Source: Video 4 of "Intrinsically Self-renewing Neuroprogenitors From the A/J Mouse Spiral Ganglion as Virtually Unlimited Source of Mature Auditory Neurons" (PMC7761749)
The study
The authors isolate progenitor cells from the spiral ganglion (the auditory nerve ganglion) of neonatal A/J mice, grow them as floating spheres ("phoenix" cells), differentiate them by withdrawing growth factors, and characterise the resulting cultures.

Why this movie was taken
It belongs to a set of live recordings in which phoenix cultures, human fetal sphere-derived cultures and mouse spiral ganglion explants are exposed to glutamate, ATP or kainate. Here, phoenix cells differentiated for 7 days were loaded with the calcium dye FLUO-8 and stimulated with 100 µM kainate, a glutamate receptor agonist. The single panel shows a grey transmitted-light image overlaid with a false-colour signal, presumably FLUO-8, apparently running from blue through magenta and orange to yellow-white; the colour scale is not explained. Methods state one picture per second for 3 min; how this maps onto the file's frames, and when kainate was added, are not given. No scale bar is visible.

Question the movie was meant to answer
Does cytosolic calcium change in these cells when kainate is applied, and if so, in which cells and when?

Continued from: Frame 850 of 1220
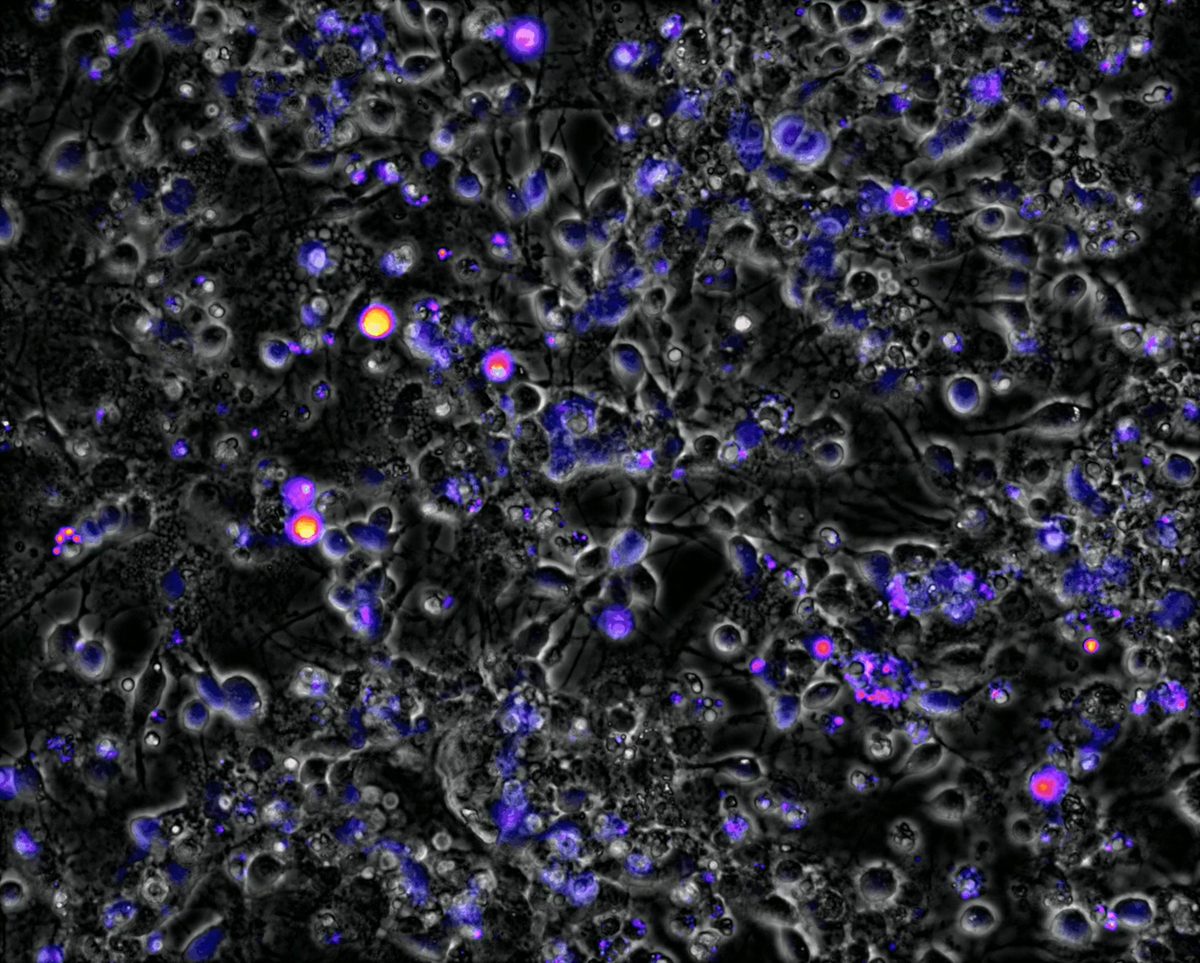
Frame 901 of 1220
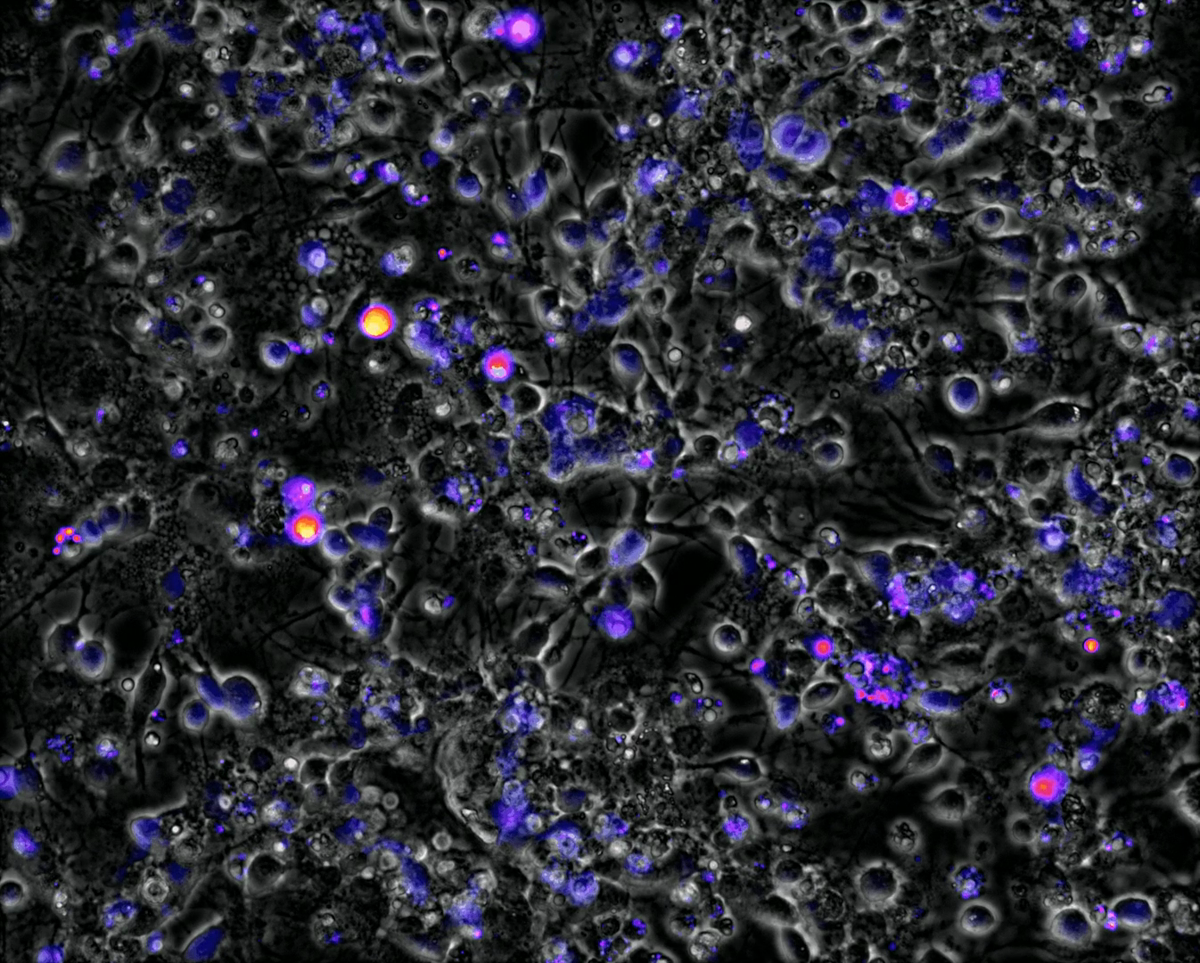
The culture's attached cells still hold resting calcium: oval somata, process-bearing cells and flat patches show no sign of a kainate response. The floating body near the top moves farther up at the end and gains a slightly brighter, more compact core, as expected of a detached, dye-filled cell settling toward focus. The weak patch beside the compact bright body in the upper right also strengthens on the side toward which the smaller floating body was moving, so it probably marks that body rather than a cell filling with calcium.

The file has so far shown about 19 different images. If they were taken one second apart, the presumed neurons have been followed for only about 20 seconds; if they were thinned from a 3-minute recording, for over two minutes. Brief calcium transients could fall between images in either case, though sustained AMPA receptor activation should still be visible.

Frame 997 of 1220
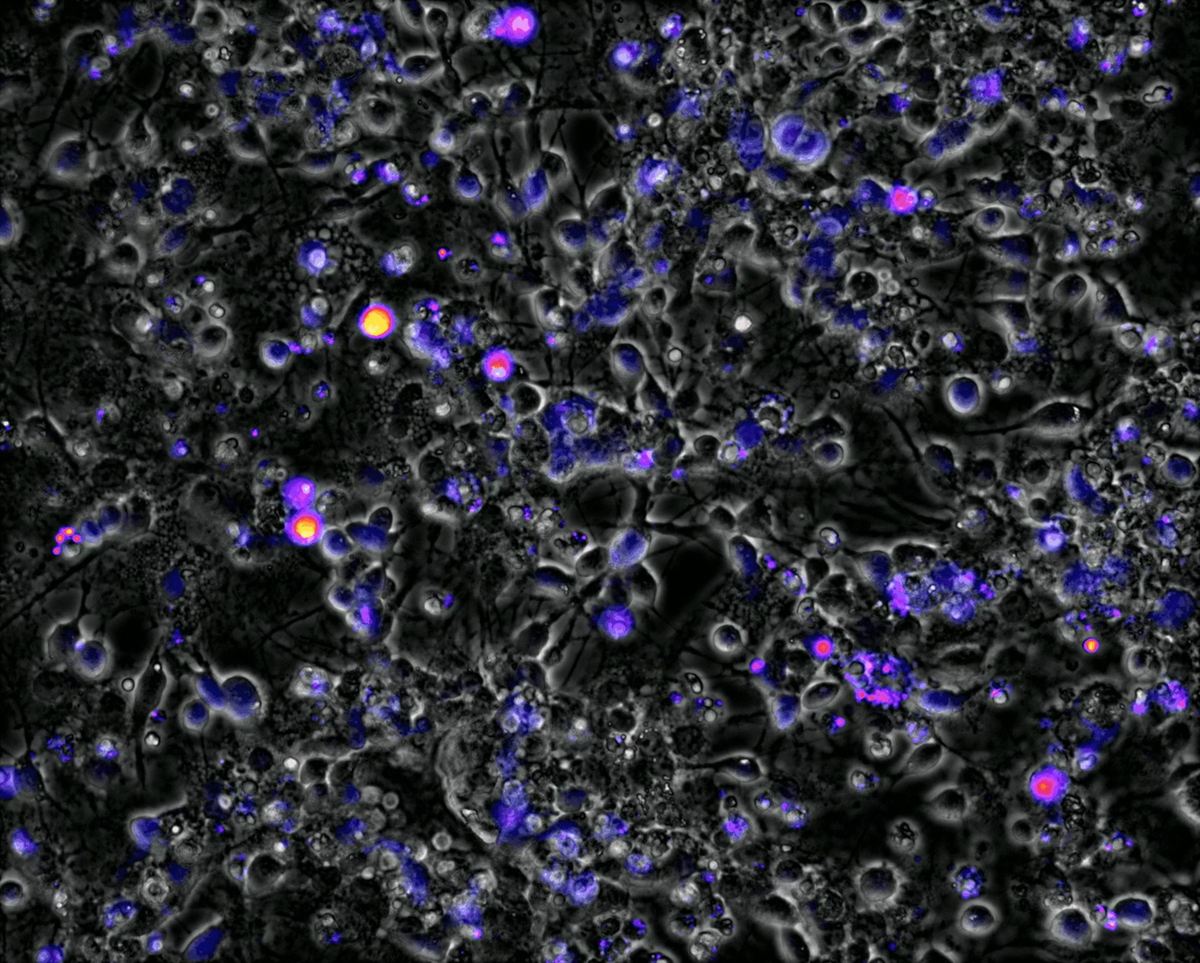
The culture's attached cells still hold resting calcium, with no sign that kainate has opened enough receptors to raise it visibly. The oval somata, process-bearing cells and flat patches all lose a little more FLUO-8 signal, as do the compact bright bodies. By now the displayed signal of a typical labelled structure is down by more than a third since the start. A steady loss shared by such different structures fits bleaching or dye leakage better than regulated calcium extrusion. Part of it is exaggerated by the display, which cuts off weak signal.

The floating body near the top takes another small step up and to the left about midway through the interval, but its core does not gain brightness. It is still moving, so it has not attached, and its earlier brightening probably reflected its height above the cells rather than a sustained calcium rise.

This interval adds about two fresh observations of silence, and delayed kainate exposure remains as plausible as missing receptors or calcium channels.

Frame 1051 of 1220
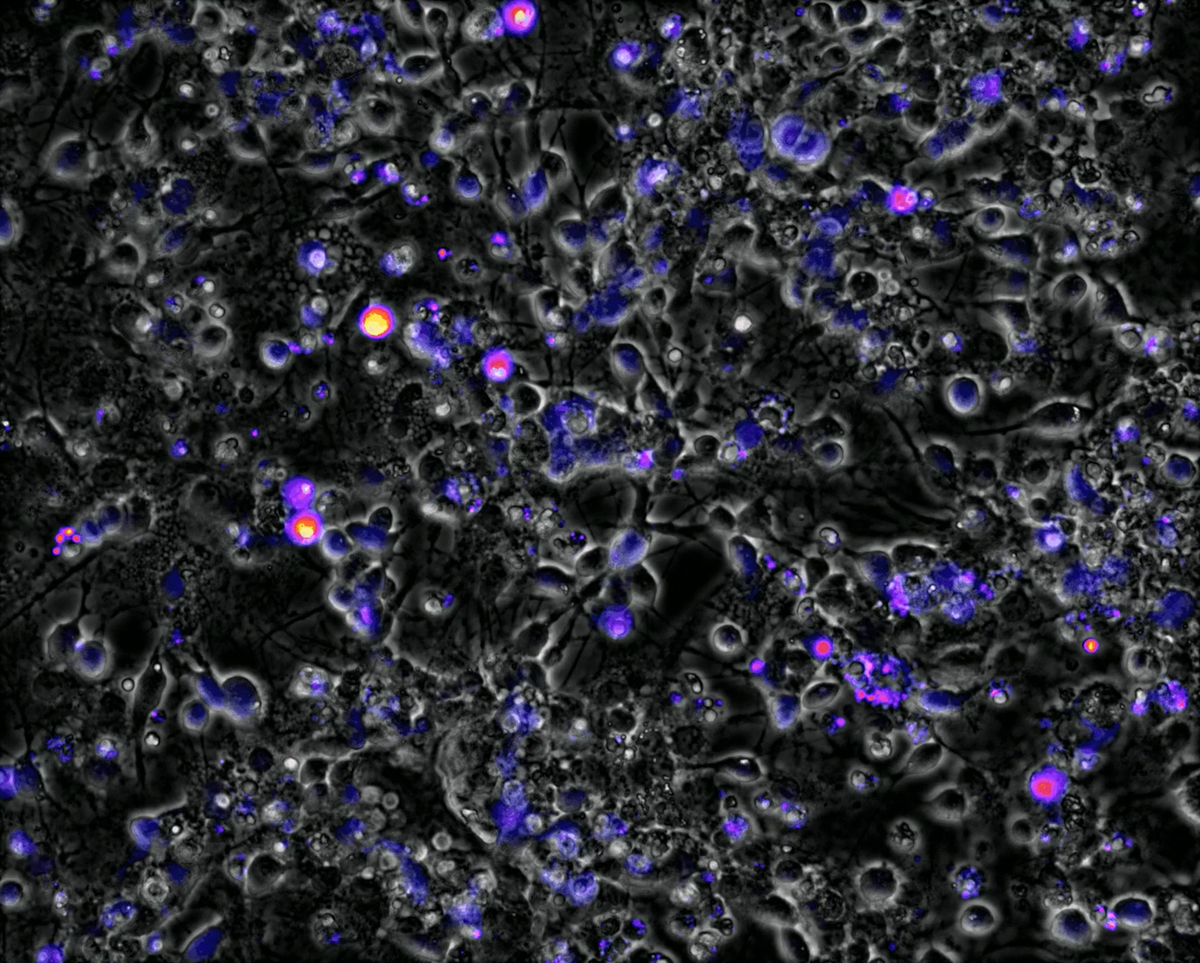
The culture's attached cells still hold resting calcium, and the clearest change is again in the floating body near the top. It takes one small step farther up early in the interval. Its core brightens and tightens at that step and then stays steady. Gain in step with movement still fits a detached, dye-filled cell settling toward focus. A calcium rise in a dying cell with failing membranes remains possible, but a receptor response should not be tied to its movement.

The oval somata around the radiating processes below the centre show no rise, and neither do the flat patches above them; both only continue their slow dimming. Another out-of-focus ring has entered at the lower left corner, and weak FLUO-8 patches appear near it at the very end. They probably come from one more floating body. With about one fresh observation, late kainate still cannot be separated from missing receptors or calcium channels.

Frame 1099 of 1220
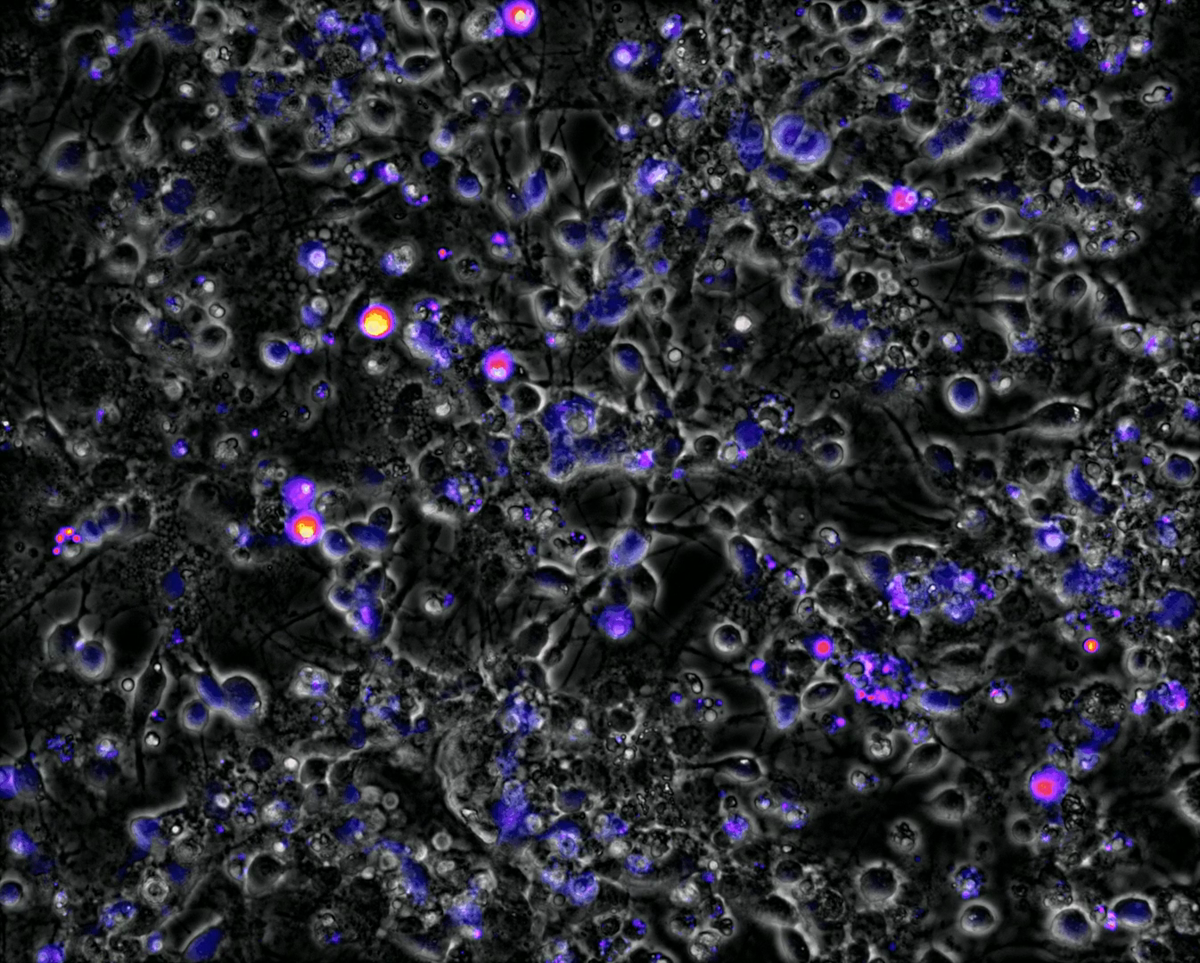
The culture's attached cells show nothing new, because a single image is held throughout. The oval somata keep the same low FLUO-8 signal in it, including the round soma in the upper right and the process-bearing cell beside it, as do the flat patches and granular clusters around them. If kainate is present, it is still not driving enough calcium entry to register in the cell bodies.

The floating body near the top also stays in place, but in a repeated image this says nothing about whether its brightness is steady. Weak patches persist among the cells at the lower left corner, beside an out-of-focus ring. As with the earlier patches, a dye-bearing body above the cells is a better explanation than a local calcium rise. The interval adds almost nothing to the choice between late kainate and missing receptors or calcium channels.

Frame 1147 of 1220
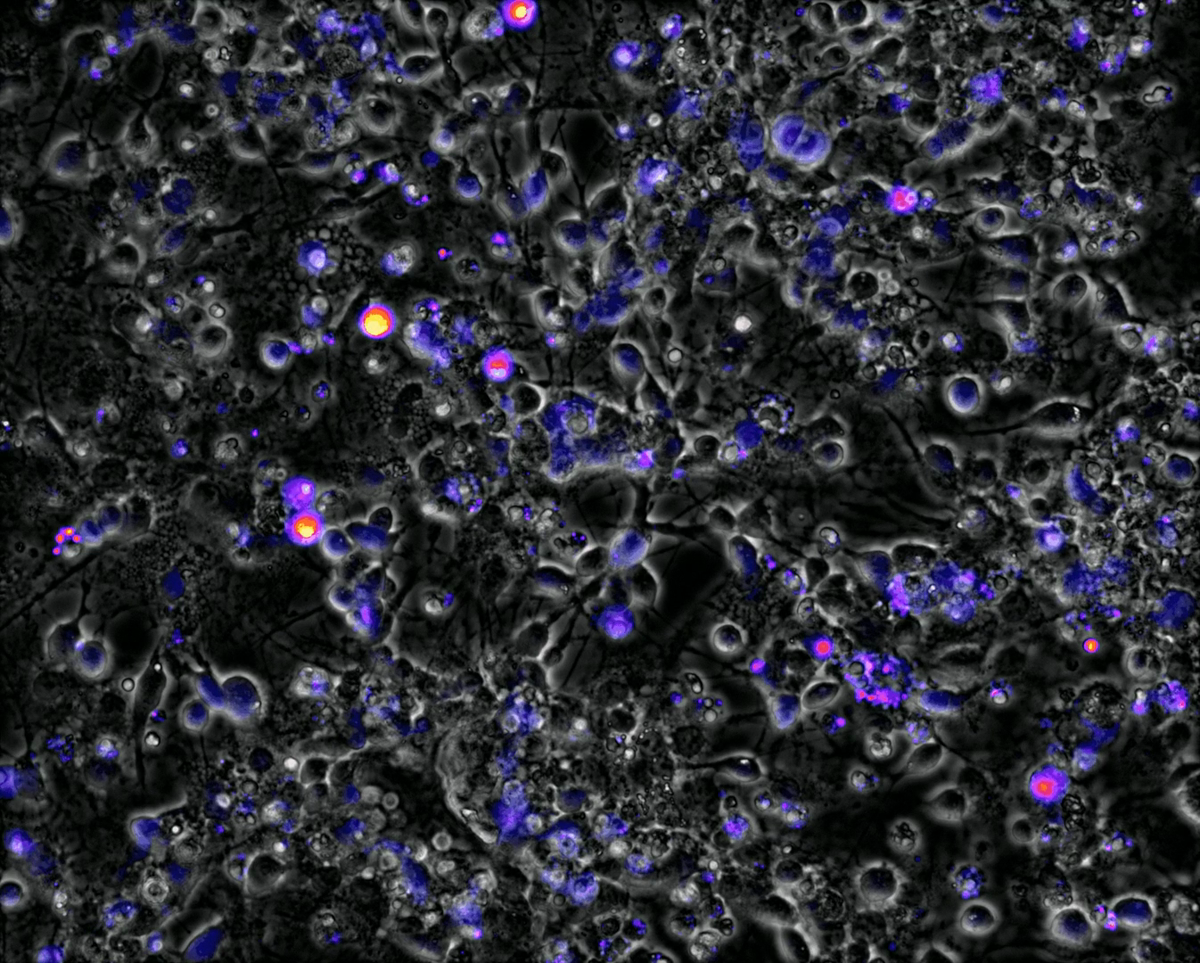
The culture's attached cells still hold resting calcium, and the clear changes come from floating bodies. The one near the top moves slightly farther up just after the interval begins, and its core becomes a little brighter and tighter. At the lower left corner, weak FLUO-8 patches shift upward along the edge together with an out-of-focus ring, so a further dye-bearing body is probably drifting over those cells. The oval somata, the process-bearing cells and the grouped cells beside the paired bright bodies show no rise. Slight pattern differences within some compact bodies are too small to read as calcium changes.

The interval holds one fresh image, and the whole file only about two dozen. If these were thinned from a 3-minute recording, they would lie several seconds apart, and a cell could raise and clear calcium unseen between them. A sustained response to kainate should still show. With little recording left, none has appeared, but without the time of addition this cannot show that the presumed neurons lack functional receptors.

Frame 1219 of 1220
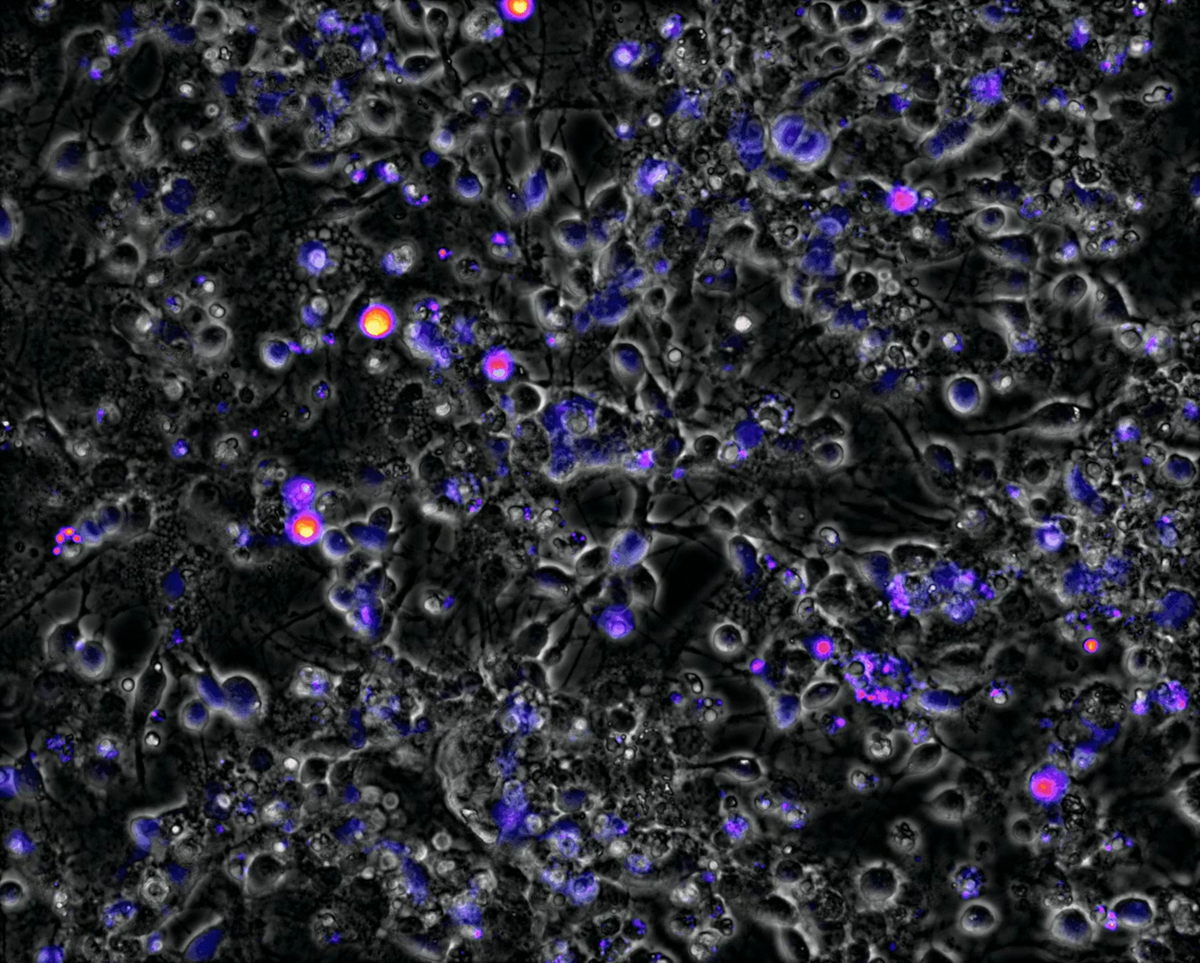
The culture ends the recording at resting calcium, with no sustained kainate response in any attached cell. The oval somata, the process-bearing cells and the paired rounded cells beside them show no rise to the last frame, only continued dimming. The floating body at the top drifts farther up to the field edge, as expected of a detached, dye-filled cell. At the lower left edge a group of cells brightens strongly for one image and then falls back. This could be a brief calcium transient, but an out-of-focus ring is passing just above them in both images, so another floating body explains it better.

The companion recording of phoenix cells given glutamate shows a lasting rise in most labelled cell bodies, so such cultures can respond, and the dye can show it. If kainate was effectively delivered here, too few cells carry active AMPA or kainate receptors to raise somatic calcium visibly, and glutamate may act mainly through other receptors. Small or brief rises, or failed delivery, remain possible, because the movie does not mark the time of addition.

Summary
This culture mixes presumed young neurons, with oval somata and thin processes, with flatter cells that may be glia or progenitors, among vesicles and probably dying cells. Kainate should open AMPA and kainate receptors, depolarise any cell that carries them and let calcium in, raising FLUO-8 signal. No such shared rise appears: the somata and flat cells only dim from frame 1 to frame 1219, together with the bright bodies, until a typical structure shows little more than half its displayed signal. Nearly all local brightenings follow out-of-focus bodies drifting up and to the left. One lights the cells beside the granular cluster (before frame 301), a patch below an oval soma (frames 301 to 349) and flat cells above the centre (frames 451 to 499). It then slows, comes into focus near the top (frame 748) and reaches the field edge. Focus slips, transmitted light dips and the medium surges for one image at frames 400 to 450. The file holds about 25 different images, each for some 50 frames, so times in seconds are unknown.

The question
The movie shows no sustained calcium rise in the presumed neurons or flat cells (frames 1, 349, 598, 901 and 1219). Companion recordings of phoenix cells show that such a response would be visible: glutamate raises signal lastingly in about three quarters of labelled structures, and ATP produces a rise that later decays in about half. The dye and these cultures can therefore respond, though those are other fields or dishes. "When" cannot be answered, because nothing marks the addition. The disturbance at frames 400 to 450 is the best candidate; if it is right, some 16 images follow without a response. Ineffective delivery, too few AMPA or kainate receptors, addition before the first frame, and rises that were brief or below the display threshold remain possible.

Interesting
Phoenix cells respond to glutamate in the companion recording but not visibly to kainate here. If kainate was delivered, the glutamate response may depend on NMDA or metabotropic receptors rather than on AMPA or kainate receptors. Confidence is low, because delivery is unproven. Kainate followed by glutamate in the same dish, and glutamate with receptor blockers such as CNQX, AP5 and mGluR antagonists, would test it.

One round oval soma in the upper right brightens by roughly half in the single blurred image (frames 400 to 450) and then returns to baseline. It could be a brief calcium transient at drug arrival, but a small floating body was passing close by. Confidence that it is calcium is low. Raw traces at full time resolution would decide.

Compact bright bodies lose signal, clearly in the upper member of the left-hand pair. I am fairly sure of the dimming but not its cause. Because ordinary somata dim too, bleaching or general dye loss is likelier than membrane failure confined to dying cells. A calcium-insensitive dye, propidium iodide and varied light exposure would separate these.

Several small rounded bodies on the right shift up or to the left, broadly as the floating bodies do. Loosely attached cells or debris nudged by the medium fit this better than engulfment, though satellite glia do clear dying neurons in dorsal root ganglia (PMC6987110). A glial marker and longer imaging would show whether any are taken up.

